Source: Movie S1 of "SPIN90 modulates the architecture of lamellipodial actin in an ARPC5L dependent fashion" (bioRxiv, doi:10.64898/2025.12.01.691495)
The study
The authors ask how SPIN90, a protein that activates the Arp2/3 actin nucleator, acts on Arp2/3 complexes of different subunit composition. They use purified proteins and mouse B16-F1 melanoma cells, chosen for their large, constant lamellipodia.

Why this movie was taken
The SPIN90 antibodies tried did not work for staining, so tagged SPIN90 was filmed in live cells. The cells overexpress full-length Ruby-SPIN90 (magenta) and GFP (green), an internal control that reports cell volume; overlap of the two looks white. Cells were on laminin and imaged by instant structured illumination microscopy, one image per second; the printed clock runs from 00:00 to 00:14. Left: merged view with a yellow box. Right: inverted-intensity images of each channel (darker means more signal), Ruby-SPIN90 above and GFP below, apparently the boxed region enlarged and rotated. White scale bars are drawn, but their length is not stated.

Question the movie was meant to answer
Where in the living cell is Ruby-SPIN90 found, and does its distribution differ from that of GFP?

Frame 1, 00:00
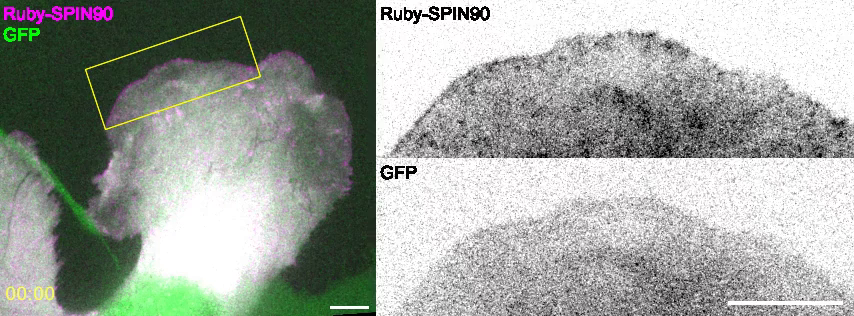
This B16-F1 melanoma cell has spread a broad, thin lamellipodium ahead of its thick cell body, the kind of protrusion that actin assembly drives by pushing on the front membrane. From other work, the WAVE complex at that membrane activates Arp2/3 to branch new filaments off existing ones, whereas SPIN90 lets Arp2/3 start unbranched filaments without a mother filament, which can then seed branching. The movie asks where SPIN90 sits in this machinery, with GFP filling the cytoplasm to report local cell thickness.

Already at the start, Ruby-SPIN90 lines the front as a thin, discontinuous rim of small patches, while GFP fades toward the same edge with no matching rim. Thickness alone therefore cannot explain the SPIN90 there; some of it is probably held by Arp2/3, actin or membrane-associated partners. Much of the rest follows GFP: both rise in a zone behind the edge, where the cell is probably thicker, and in the cell body, suggesting a large soluble pool, perhaps enlarged by overexpression. Neighbouring cell regions carrying mainly GFP show that expression ratios vary between cells, so the comparison is best made within this one. One frame cannot tell whether the edge is advancing or how long the patches last.

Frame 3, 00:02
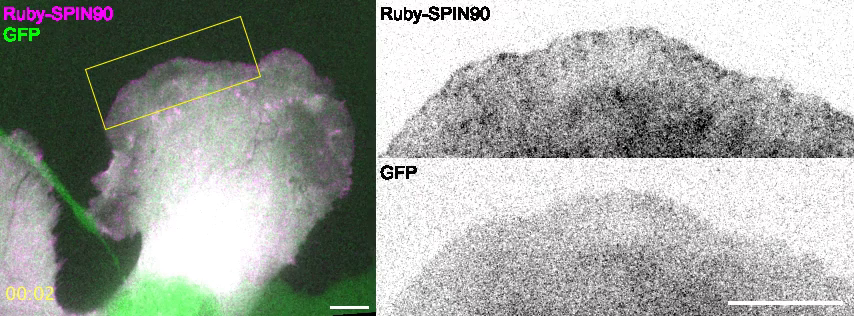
The lamellipodium is pushing forward, though only slightly in two seconds: its front moves outward in both the Ruby-SPIN90 and GFP signals, most clearly at the crest and along one shoulder of the enlarged region. Matching movement of the volume marker means the cell margin itself advanced, probably because actin filaments kept growing against the membrane.

SPIN90 keeps its patchy rim and moves with the new front, while GFP still forms no rim. A label fixed to older actin would be expected to fall behind the advancing membrane, so this fits SPIN90 being held at the membrane or continually recruited to newly built network, but the step is too small to choose between these. Patch strength changes along the rim from second to second, which could be turnover or photon noise. The SPIN90-rich zone behind the edge stays roughly in place and again follows GFP, supporting a largely thickness-related signal there. None of this yet shows that SPIN90 drives the advance.

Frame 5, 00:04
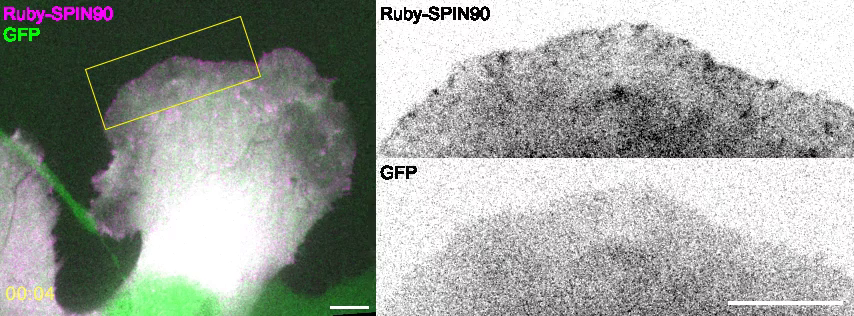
The lamellipodium keeps creeping forward at the crest, along the flanking shoulder and on the opposite slope, in both the SPIN90 and GFP signals, so actin assembly is probably still outpacing any rearward flow. SPIN90 at the front now looks less like a line and more like separate foci, and its hold on the front becomes uneven. The crest rim thins sharply within the last second, so that its brightness relative to the cytoplasm just behind falls from clearly higher to about equal, while a stronger cluster sits on the opposite slope. GFP shows no matching foci, so thickness is an unlikely cause; local binding, clustering or loss could produce them.

One shoulder patch is informative: it began at the margin and stayed in place for two seconds while the membrane moved slightly past it. This hints that some SPIN90 is retained in the actin network, while fresh recruitment would be needed to keep a rim at the front. It qualifies my earlier impression that the rim simply travels with the membrane. Behind the crest, a compact SPIN90 focus persists within the GFP-rich zone. GFP is raised there too, but more weakly, so thickness may not explain all of it.

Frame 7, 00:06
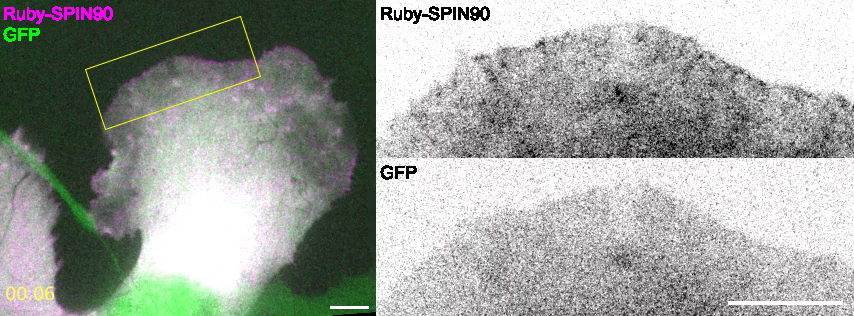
The lamellipodium is now advancing unevenly: the crest has almost paused, while the opposite slope keeps moving and the flanking shoulder pushes out into a sharper corner, suggesting that the balance of actin growth and rearward flow varies along the front. SPIN90 varies too. On the shoulder and opposite slope it still marks the margin without a GFP counterpart, but at the paused crest the rim is now dimmer than the cytoplasm behind it, leaving little or no excess over GFP. The strong cluster on the opposite slope has given way to a finer, more even rim within about a second, so SPIN90 there probably exchanges or redistributes quickly.

The shoulder patch fades at the margin, and a compact SPIN90 focus then lies directly inward on the same line. This could be the same SPIN90 carried back as the network flows rearward, or a new focus; the gap of about a second leaves that open. A short oblique streak beside it borders an outer strip that is paler in both signals, so it probably marks a fold or step in thickness.

Behind the crest, the SPIN90 focus persists. GFP shows a small spot slightly inward of it, no stronger than noise, so local thickening explains little of the focus.

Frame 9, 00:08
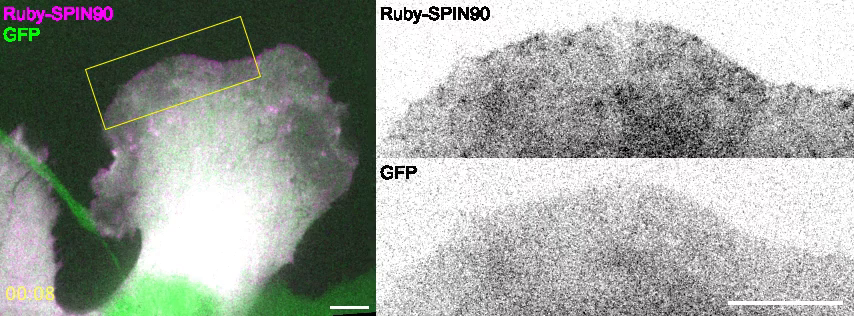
The lamellipodium is evening out its front into a smoother arch. The shoulder's sharp corner has rounded off and drawn back slightly, while the margin between it and the crest filled forward, the opposite slope advanced and the crest edged outward again. Protrusion is therefore probably passing between neighbouring stretches, with membrane tension helping to flatten local points.

SPIN90 lines only parts of this reshaped margin. It exceeds GFP along the filled-in shoulder and the opposite slope, but at the crest the rim is at its weakest, with SPIN90 fading toward the edge much as GFP does. The outer corner that drew back also carries little excess. Enrichment is therefore local and reversible, and the membrane can resume advancing where it is nearly absent. The shoulder's oblique streak faded as the corner rounded, which fits a transient fold.

A compact, very strong SPIN90 spot appeared on the opposite slope and was gone within a second. It was too bright for photon noise and had no GFP match, so it was probably a brief cluster that dispersed or left the focal plane.

Behind the crest, the SPIN90 focus is looser but still exceeds its surroundings clearly, whereas GFP there is raised only slightly.

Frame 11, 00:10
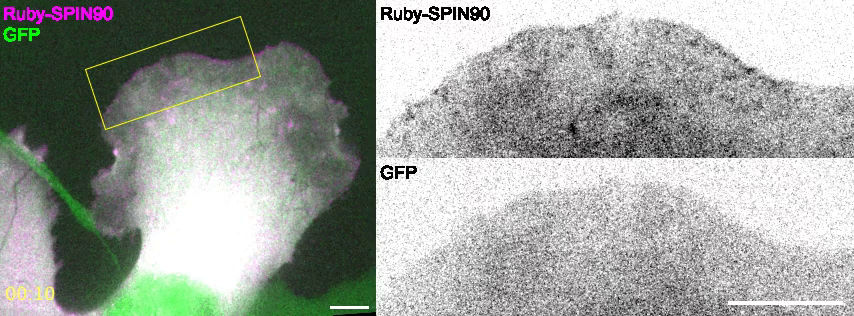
The lamellipodium speeds up along nearly its whole enlarged front, covering in these two seconds roughly one and a half times what the shoulder and opposite slope covered in the two before. The shoulder bulges forward most, the crest pushes out a small point, and the margin between them also advances, filling most of the gap. On the opposite slope, the inward corner fills in, which fits local actin growth assisted by membrane tension smoothing the curve.

SPIN90 on that slope changes too: separate foci on and just behind the margin give way to a thinner, nearly continuous rim along the reshaped edge, again with no GFP counterpart. New recruitment at the front would produce this, as would inward foci dispersing. At the crest a little SPIN90 excess returns, but far less than at the start, so the faster advance there does not depend on a strong rim.

Behind the crest, the SPIN90 cluster has spread into a diffuse arc. Toward the shoulder, a compact, dark focus has appeared over the last two seconds without a matching GFP spot, so local thickening is unlikely. It may be SPIN90 gathered on an actin-rich or endocytic structure, though its identity is open.

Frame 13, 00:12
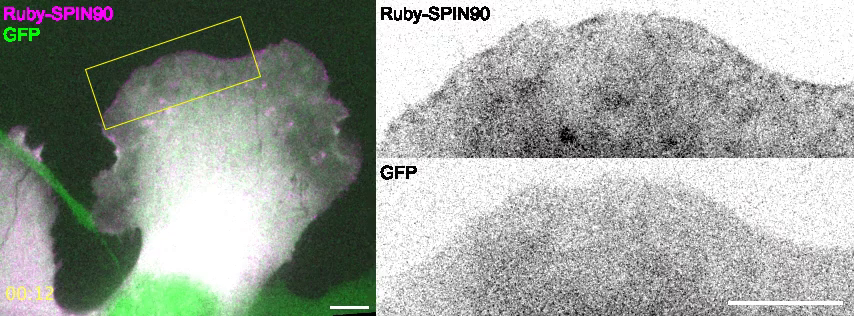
The lamellipodium is broadening its front: the small point at the crest is absorbed as the margin beside it catches up, leaving a rounded lobe. The shoulder and opposite slope keep advancing, but the stretch between shoulder and crest now nearly stalls, so a dip deepens there and separates two lobes. Actin assembly is probably spreading sideways along the membrane on the lobes and lagging in the dip. SPIN90 follows part of this remodelling, thickening along the shoulder-facing flank of the new lobe and forming a fine rim down the opposite slope, where foci were scattered a second earlier. GFP still has no rim.

The compact SPIN90 focus behind the margin has grown and stayed recognisable for three seconds without a clear GFP counterpart, making noise or local thickening poor explanations and SPIN90 accumulation likely. It moves about a tenth of the enlarged scale bar in two seconds, inward and also sideways toward the outer flank, faster than the front advances. Rearward actin flow could contribute, but the sideways path would suit a moving endocytic or vesicular structure as well. Meanwhile the diffuse arc behind the crest shrinks to a small cluster, so SPIN90 assemblies there differ in stability.

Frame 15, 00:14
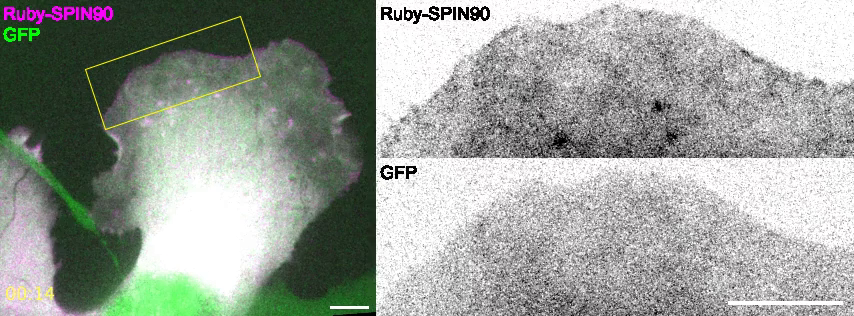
The lamellipodium is extending its crest, the opposite slope and the outer flank of the shoulder, partly filling the corner beside the slope, while only the shoulder's top stays nearly still. Actin growth is probably outrunning rearward flow along most of this front. SPIN90 is unevenly shared among these advancing stretches: on the opposite slope, separate patches join within a second into a short, strong band where GFP shows none, so local recruitment is more likely than thickening. The shoulder's flank advances as far as the crest with its weakest rim so far. Rim strength and advance are therefore not tightly linked.

Behind the margin, the shoulder focus persists and drifts further inward, more slowly. A GFP spot lies beside it at 00:13 only, too brief to account for a focus that has lasted five seconds. Behind the crest, a faint accumulation becomes compact and does not drift inward, and another focus appears within the last second, ahead of it, both without GFP matches. The differing motion weakens my suggestion that rearward flow alone carries the foci; some may be anchored, perhaps at endocytic or adhesion-linked actin.

SPIN90 thus has a soluble pool plus enrichment along parts of the edge and in internal foci, but localisation alone cannot show that it drives protrusion.

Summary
The B16-F1 cell pushes a thin lamellipodium outward, probably by actin growing against the membrane faster than the network flows back. From 00:00 to 00:14 the crest advanced by roughly a fifth of the enlarged panel's scale bar, and the shoulder and opposite slope by about a quarter, in both the SPIN90 and GFP signals. The front moved about one and a half to two times as fast in the second half as in the first. The crest paused near 00:06, the front smoothed at 00:08, most of it sped up by 00:10, and a dip between shoulder and crest deepened at 00:12 as that stretch stalled.

SPIN90 lined the whole boxed front at 00:00, but its rim then changed from place to place. The opposite slope kept an excess over GFP throughout, as foci, a fine rim or a short band (00:14). The crest lost nearly all of its excess by 00:06–00:08 and regained only some. From other work, SPIN90 lets Arp2/3 start unbranched filaments; in yeast such filaments prime branched networks (PMC10152144), and a position at the membrane would suit that role. Much of the remaining SPIN90 followed GFP in the thicker cell body, as a soluble pool would. Compact SPIN90 foci also sat behind the margin: one behind the crest from 00:00, others from 00:09.

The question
Ruby-SPIN90 is found at the lamellipodial front, in foci behind it and through the cytoplasm. Its distribution differs from GFP's: SPIN90 forms a rim or patches where GFP simply fades, most evenly at 00:00 and later mainly on the flanks of the crest. Thickness alone would have given both proteins the same pattern.

The movie answers clearly for the edge in this cell, with the limit that enrichment is local and comes and goes within seconds. For the internal foci it answers fairly well: SPIN90 stands well above its surroundings, while GFP is raised weakly or only briefly. One overexpressing cell cannot establish where endogenous SPIN90 sits, nor can this movie show what holds it there. In a companion movie, an N-terminal SPIN90 fragment lacking the Arp2/3-binding region also lines the edge where GFP does not, so binding to Arp2/3 is probably not required to reach it. Whether SPIN90 drives protrusion remains open.

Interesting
1. SPIN90 gathers in compact foci behind the margin (00:10, 00:14). One travels inward and sideways for five seconds and slows, while others stay nearly still. They could be endocytic actin, adhesion-linked actin or overexpression clusters. I am fairly sure they exist but unsure of their identity. Endogenously tagged SPIN90 imaged with clathrin, paxillin and Arp2/3 markers would test this.

2. SPIN90 at the rim is not tied to how fast the edge moves. The crest advanced fastest after 00:08 with a weak rim, and the shoulder's outer flank advanced by 00:14 with little SPIN90 excess, yet the opposite slope advanced with a strong one. A shoulder patch also stayed put as the membrane passed (00:02–00:04), with a focus directly behind it at 00:06, hinting at carriage into the network; SPIN90 spots marked in a companion movie do move inward from the edge. My confidence is moderate, given noise and only 14 seconds. Kymographs relating edge speed to the SPIN90/GFP ratio would test it, and photobleaching the rim would separate membrane retention from network turnover.

3. The cell's flank next to the shoulder, outside the box, retracts after about 00:09 into a deeper notch with bright spots in both signals, while the front advances. Its SPIN90 excess over GFP falls to little or none as it retracts, unlike the neighbouring lobe beyond the opposite slope, which protrudes and keeps its excess. Local contraction or lost adhesion could cause the retraction. I am fairly sure of the shape change but not of its cause, and folding could distort the comparison. Imaging in depth with adhesion and myosin markers would help.

